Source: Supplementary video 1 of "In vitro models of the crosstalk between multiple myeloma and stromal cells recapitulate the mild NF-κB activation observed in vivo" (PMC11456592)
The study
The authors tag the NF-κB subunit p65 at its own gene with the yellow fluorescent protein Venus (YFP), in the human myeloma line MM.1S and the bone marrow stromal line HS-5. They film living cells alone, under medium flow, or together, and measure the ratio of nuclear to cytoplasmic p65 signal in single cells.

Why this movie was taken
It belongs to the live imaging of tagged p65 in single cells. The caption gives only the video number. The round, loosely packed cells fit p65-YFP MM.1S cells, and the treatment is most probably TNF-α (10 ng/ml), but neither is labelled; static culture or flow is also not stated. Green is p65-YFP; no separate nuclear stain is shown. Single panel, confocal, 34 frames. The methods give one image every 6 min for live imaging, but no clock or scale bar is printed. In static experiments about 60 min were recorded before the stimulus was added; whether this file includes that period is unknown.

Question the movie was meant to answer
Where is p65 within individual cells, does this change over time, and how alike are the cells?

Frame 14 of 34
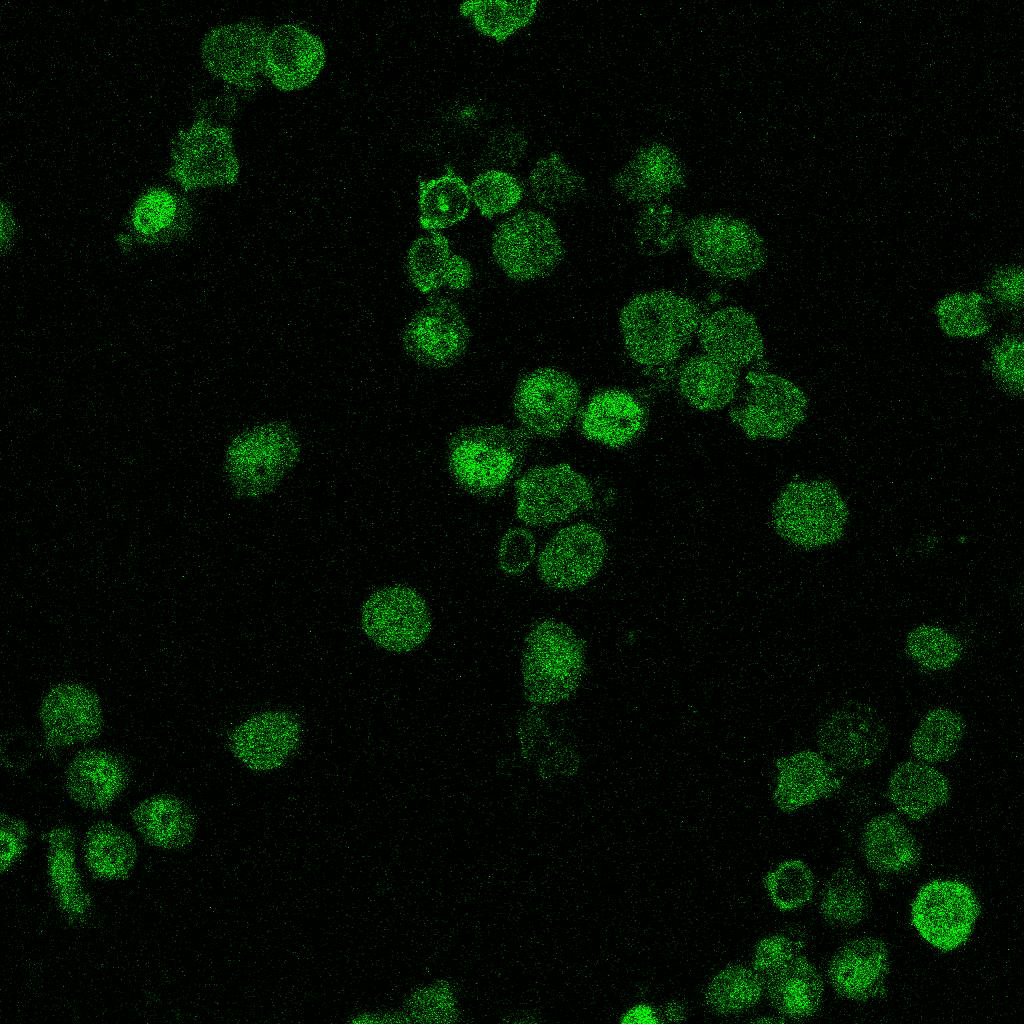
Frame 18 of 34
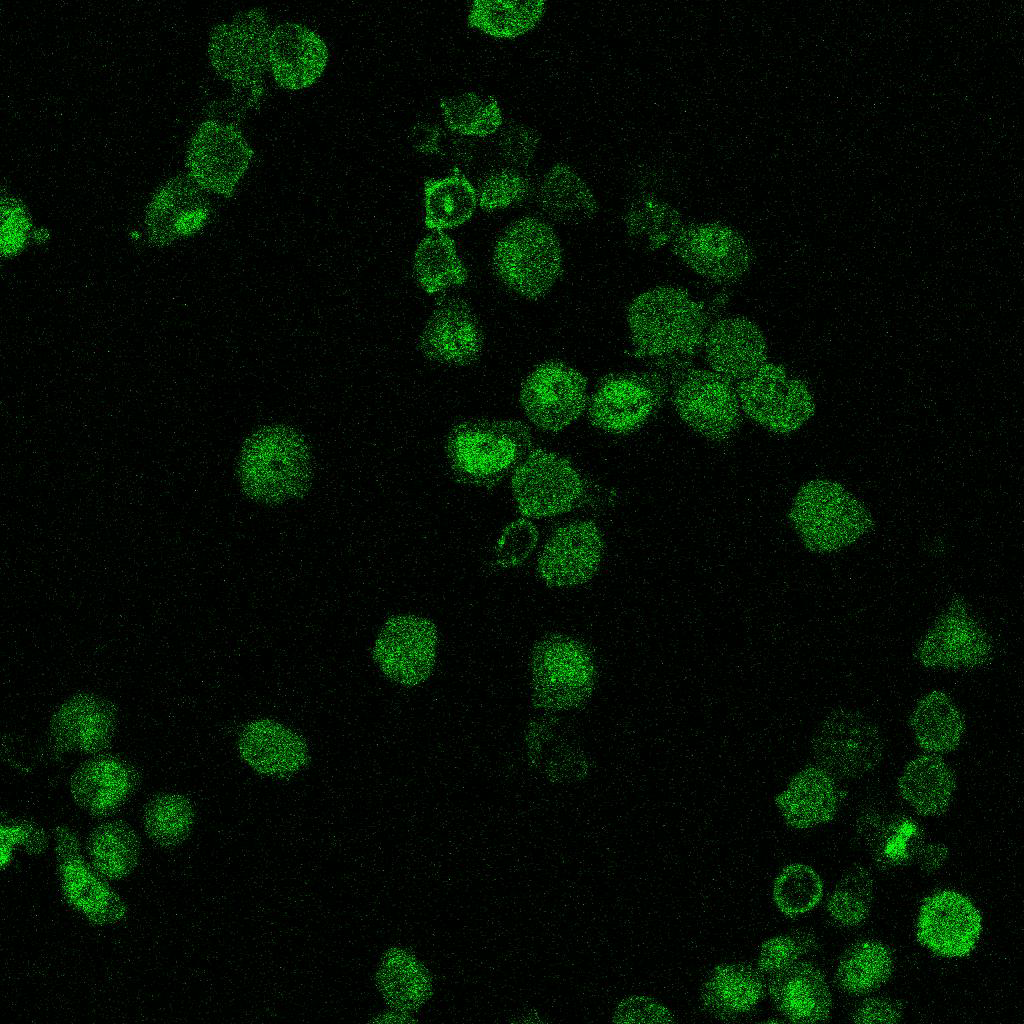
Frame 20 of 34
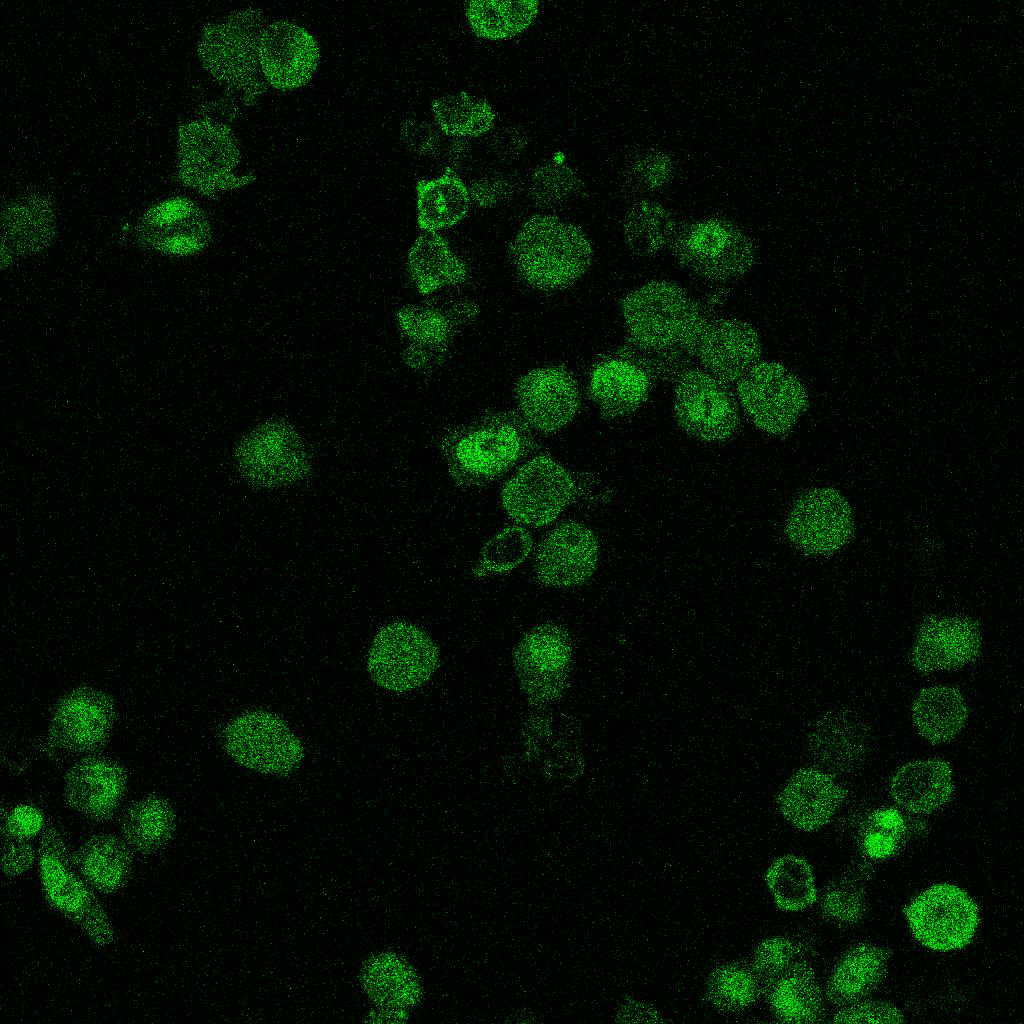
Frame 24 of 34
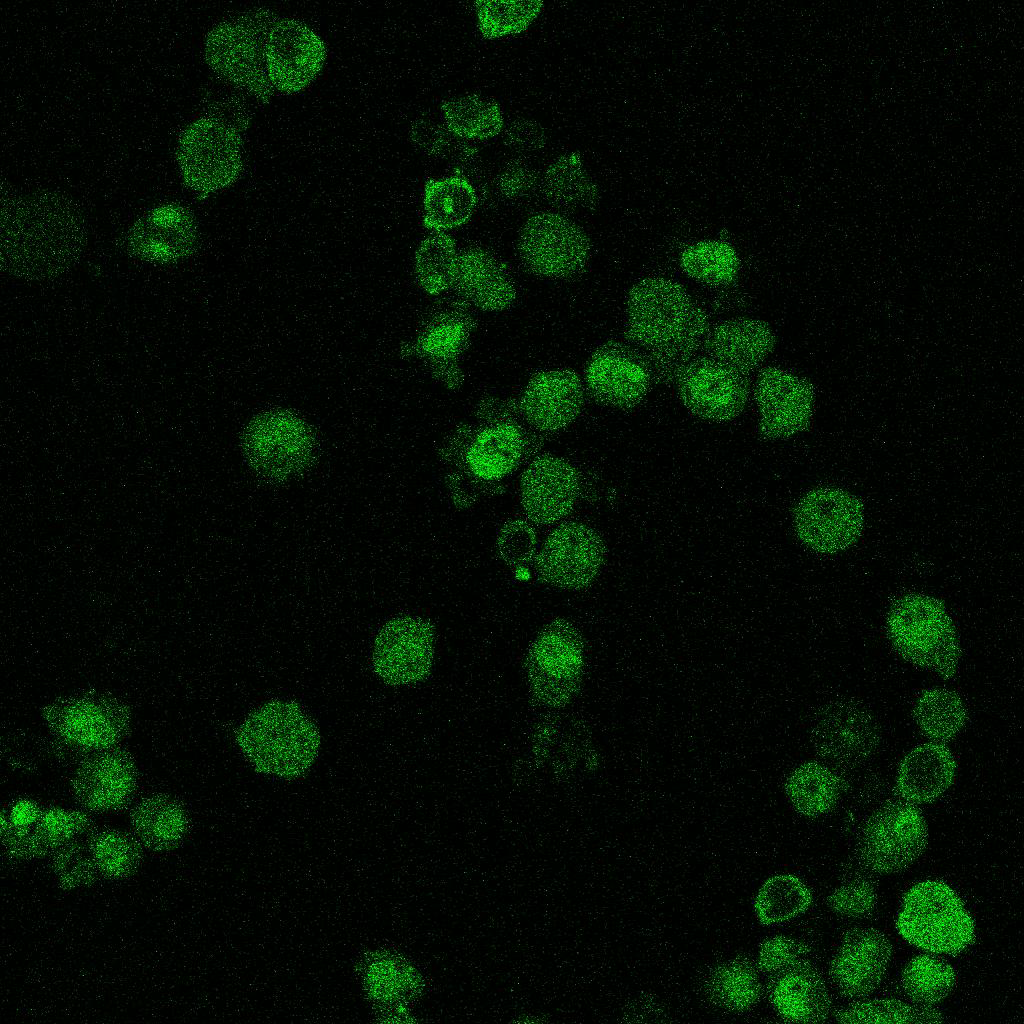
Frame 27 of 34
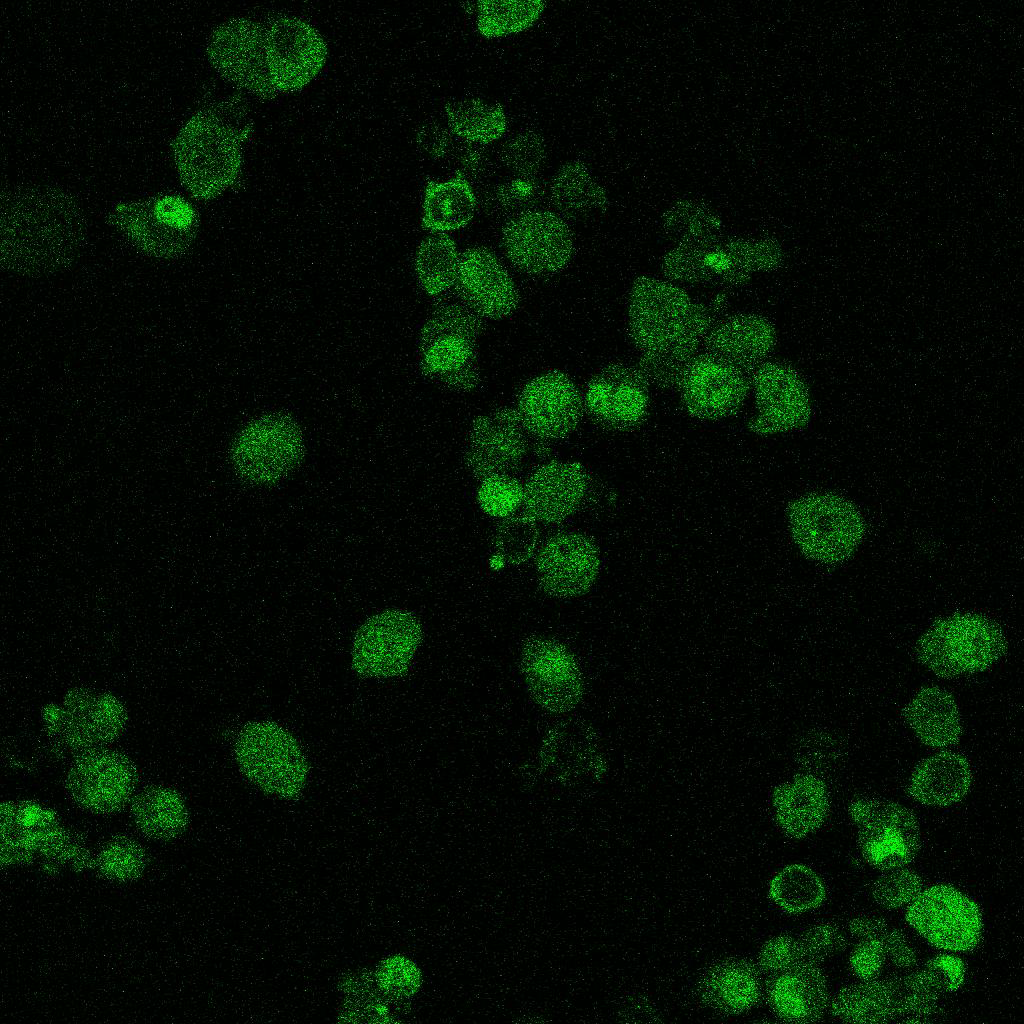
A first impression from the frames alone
Rising nuclear p65 precedes blebbing in a subset of cells, with a lag of many frames. Seen: in the upper-right cell, p65 is even near frames 13-15, concentrates over frames 16-22, then the cytoplasm breaks into dim lobes at 23 and the nucleus becomes a small intense body by 25-27. Other fragmenting cells also held bright nuclei beforehand. The right trio cell and the lower central-right cell are loaded but stay intact, and the last blebbing cell was only moderately loaded, so loading is neither sufficient nor clearly required. Established: RelA usually promotes survival under TNF, so enrichment of deaths among strong loaders would be unexpected. Inference: p65 may mark stronger receptor signalling that also drives death, or the brightening may be early nuclear shrinkage.

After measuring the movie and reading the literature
Early nuclear p65 tends to precede cell death
In one field of one movie, 5 of 9 tracked myeloma cells that later broke into blebs, but only 2 of 23 that stayed whole, had strongly nuclear p65 beforehand; the difference is not significant among responding cells alone, and its cause, including possible damage from imaging, is untested.

The tests that would decide the interpretation cannot be run on this file: there is no DNA stain to measure nuclear volume, no caspase reporter, no mock-treated control and no second movie of these cells. Fates were scored by eye. Among cells that responded at all, the difference is only a trend (AUC 0.75, p=0.083 and 0.71, p=0.095).

What is seen is narrower. p65 lies in a cytoplasmic ring in frames 1-3, becomes even in most cells at frame 4, and a minority of cells then fragment, mostly from about frame 18. Of 32 tracked cells, nine fragmented. At frames 12-14 a core-to-rim index of at least 2.5 was present in 5 of 9 later deaths and 2 of 23 survivors. The difference was already present at frames 5-8 (AUC 0.84, p=0.003), survives removal of any one death, and remains with nine excluded cells added (0.80). A mask-free ratio shows nothing before entry (0.51) and smaller differences afterwards (0.66, 0.73, 0.77), and later landmarks are not significant. Brightness and size do not predict fate.

The timing is mixed. Five cells (5, 8, 24, 49, 62) load 7-16 frames before blebbing. The upper-right cell (15), the first reader's main example, and a lower-left cell (39) rise only 4-5 frames before it. One death (31) stayed weakly loaded, and seven survivors reached 2.0. The first reader's 'neither sufficient nor clearly required' therefore holds, although loading often began before frame 13.

Shrinkage is not settled. In cells 5, 8 and 24 the core gained 24-30% while the rim lost about 24% and the whole mean hardly changed, which fits redistribution. But the bright area contracted in 5 and 8 with near-constant sum, and was unreliable elsewhere.

My preferred inference, at about 35%, is that a shared upstream signal drives p65 entry and death. Imaging damage is a serious rival: the Methods use Hoechst and 405 nm light every 6 minutes. In video 2, stromal cells load strongly without visible deaths; this is another cell line.

The paper does not report the association. It says MM.1S cells 'do not die upon stimulation', and Figures 1, 2 and 3 show localisation only. The nearest opened work, PMC5177917, measures RelA and death in separate HeLa experiments and points the other way. What is left as new is a same-cell association in one field, needing blind scoring with unstained and mock controls.

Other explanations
1) Imaging or handling damage (about 25%). For: Methods add Hoechst/NucBlue (1:100 in static culture) and image at 405 nm every 6 min; the paper says MM.1S do not die on stimulation, yet cells die here. Against: entry is synchronous. Needed test: mock-treated and unstained movie; none supplied. 2) Early dying process or nuclear shrinkage (about 20%; about 50% for the late rise in 15 and 39). For: in 5 and 8 the bright area contracts with near-constant sum. Against: rim loss of about 25% with unchanged whole-cell mean in 5, 8, 24, though a shrinking nucleus can also dilute the cytoplasm. Needed test: nuclear volume with a DNA dye; cannot be run. 3) Mostly a responder/non-responder split (about 15%, may combine with the above): non-responders survived within the movie, and responders alone give p=0.083-0.095. 4) Shape or focus of round cells (about 10-15%): rim dimmer in deaths at 12-14, mask-free ratio weaker; against, no difference in frames 1-3, area or mean.

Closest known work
Nearest opened: PMC5177917 (passages), HeLa EGFP-RelA under TNF pulses with death measured by a separate caspase reporter; shorter RelA residence accompanies more killing across conditions. Same: single-cell RelA, TNF and death. Differs: not the same cells, opposite direction, HeLa. PMC7734648 (passages opened): RelA-A20 dynamics shape TNF necroptosis in L929, mostly protective; death by propidium iodide; no excess of deaths among strong loaders in the passages read. PMC5346295 (passages opened): in myeloma, TNF survival signalling is assigned to RelB:p50 with RelA not required; population data. Abstracts only: PMC11524587 (RELA-GFP heterogeneity in pancreatic lines), PMC2364001 (relA over-expression and apoptosis), PMC11468280 (Hoechst in live imaging). Left as new: a same-cell association of early endogenous p65 entry with later fragmentation, 9 deaths and 23 survivors in one field. Ten keyword searches of titles and abstracts cannot exclude an earlier report.

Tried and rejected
No difference by fate: mean brightness, cell area, crowding (1.9 vs 2.1 neighbours, p=0.75), localisation before nuclear entry (AUC 0.51). No repeated frames in the main movie and little saturation. Withdrawn from the first draft: that nuclear shrinkage is rejected for cells 8, 15, 39 and 62; the Otsu area cannot decide it, and rim/core change supports redistribution mainly in 5, 8, 24. The lower-left elongated cell, left-edge cell 17 and late entrants could not be tracked from early frames. Cells 2, 9, 10, 11, 12, 14, 16, 18, 43, 52, 56, 57, 59, 64 were excluded as dim, lost, overlapping, at an edge or ring-like; adding nine of them kept AUC 0.80.

